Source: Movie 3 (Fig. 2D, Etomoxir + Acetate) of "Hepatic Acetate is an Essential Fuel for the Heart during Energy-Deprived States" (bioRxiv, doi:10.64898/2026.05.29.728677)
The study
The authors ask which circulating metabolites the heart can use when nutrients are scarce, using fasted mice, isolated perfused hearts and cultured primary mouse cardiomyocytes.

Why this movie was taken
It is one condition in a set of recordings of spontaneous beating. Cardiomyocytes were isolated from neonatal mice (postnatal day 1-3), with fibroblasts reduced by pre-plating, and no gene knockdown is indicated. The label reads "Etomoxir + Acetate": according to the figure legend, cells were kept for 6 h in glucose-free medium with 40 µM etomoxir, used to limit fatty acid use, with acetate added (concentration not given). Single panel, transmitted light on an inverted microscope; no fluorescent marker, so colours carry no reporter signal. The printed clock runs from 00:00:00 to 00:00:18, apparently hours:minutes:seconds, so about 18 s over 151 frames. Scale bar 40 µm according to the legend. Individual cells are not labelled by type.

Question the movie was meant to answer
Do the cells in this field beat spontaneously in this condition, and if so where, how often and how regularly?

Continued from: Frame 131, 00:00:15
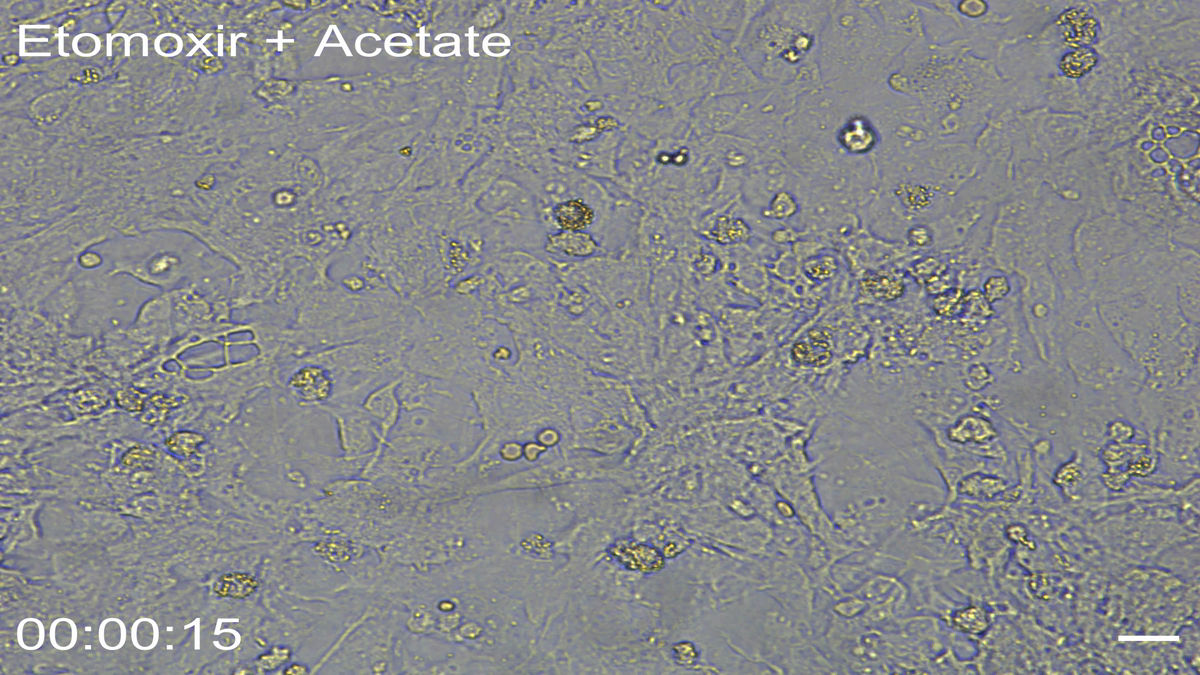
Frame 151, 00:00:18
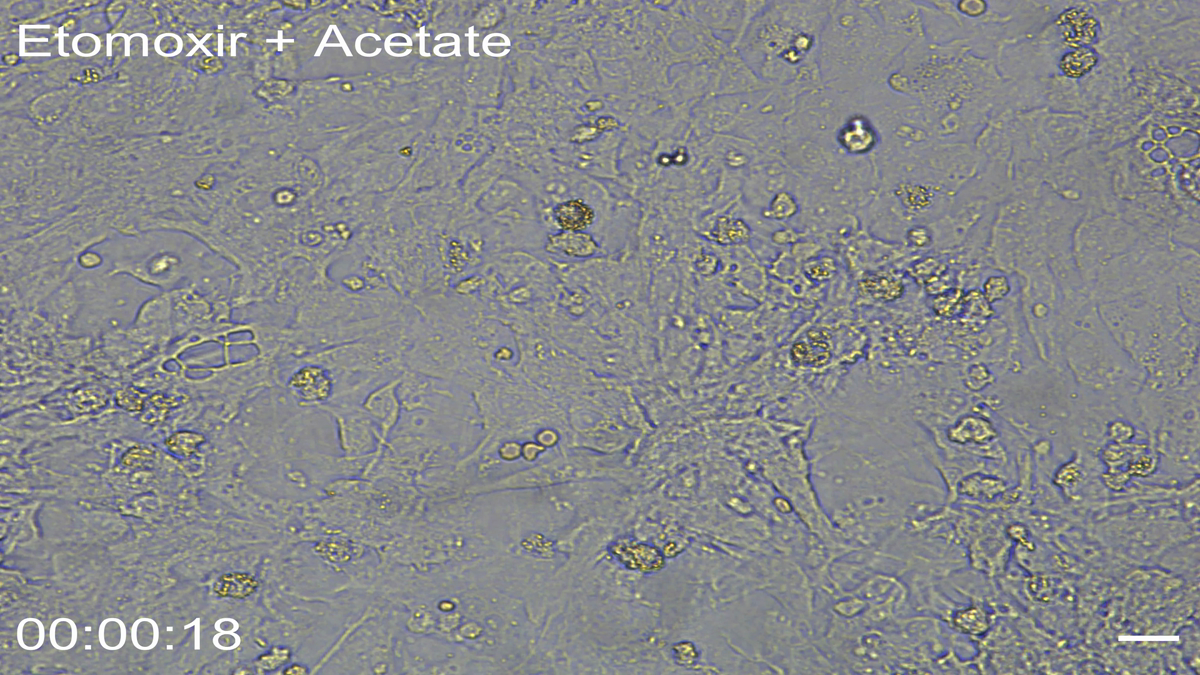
A further contraction begins as the movie ends, about the fortieth. Behind the smooth area's edge, the small oval cell and the bright granule rest through the two preceding images, then shift about 3 µm into the patch in the last one, while the large granular cell above barely moves. The lower-right patch, the upper centre and the left edge are shortening too, whereas the vacuolated compartments and upper-left cells are still at rest, in keeping with their usual lag of about a tenth of a second. Relaxation falls beyond the recording.

The shift is as large as in the first seconds and the sheet keeps its resting layout, so neither run-down nor contracture has appeared over 18 s. The field beats at about 130 per minute, nearly always as one unit, with intervals of roughly 0.36-0.6 s, so the rhythm is fairly but not perfectly regular. The cells probably still make enough ATP after 6 h, but only comparison with etomoxir alone could show whether acetate helps sustain beating, and tracing whether it is burned.

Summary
Neonatal heart muscle cells beat across most of this sheet throughout the 18 s recording, about forty times. In such cells, spontaneous depolarisation triggers calcium release and myosin pulls on actin; calcium removal then lets the cells relax. In each beat, central cells draw together by 2-3 µm and return within about a quarter of a second, and the left, upper and lower-right parts shorten by 1-2 µm. The lower centre and lower right lead; the upper-left cells and the vacuolated compartments peak about a tenth of a second later. A little after 4 s, the upper and left parts missed one beat that the lower centre and lower right made, then rejoined. Large granular cells barely moved, and the sheet returned to the same resting layout with no visible contracture, tearing or run-down. Crossbridges, SERCA and the sodium pump need continuous ATP, so these cells were probably still making it after 6 h without glucose and with etomoxir. The source could be acetate, amino acids or stored fuel.

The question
Yes, cells in this field beat, and probably spontaneously, as no pacing is mentioned. Movement is strongest in the central patch and at the left, with clear beating at the lower right and upper left. The rate is about 130 per minute. Intervals run from roughly 0.36 to 0.6 s around a mean of 0.46 s, which is more variation than the eight or so images per second would add to a perfectly even rhythm. The left follows the centre one-to-one except for the missed beat, so the regions probably share a trigger. In the companion etomoxir-only field and in the control-knockdown field with etomoxir, the same measurement found no beating, while the glucose field and the control-knockdown field with etomoxir plus acetate beat. That fits acetate restoring beating, but it is one field per condition, and it does not show that acetate is oxidised for ATP.

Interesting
1. The upper and left parts skip a single beat while the lower centre and lower right contract. Excitation probably started on the lower side and met weak coupling or refractory cells; failed calcium release is an alternative. The skipped movement is sure, the cause is not. Fast voltage and calcium imaging, repeated with a gap-junction blocker, would separate these.

2. The vacuolated compartments at left shorten by about 4 µm and return with nearly every beat, about 0.1 s after the lower centre. Conduction in neonatal rat cultures, about 17 cm/s (PMC9713696), would cover that distance in a few milliseconds, so slow local contraction, weak coupling or passive squeezing is more likely than ordinary conduction. The lag is moderately sure, the cell's identity is not. Troponin and lipid staining with calcium imaging would help.

3. Large rounded granular cells barely move beside active cells, and one small rounded cell at upper left shifts about 3 µm, mostly between 6 and 9 s, without return. Poor adhesion or death is likely but unproven; isolation damage and fuel stress would look alike. Viability dye and a gentle wash, compared with glucose-fed and etomoxir-only cultures, would help.

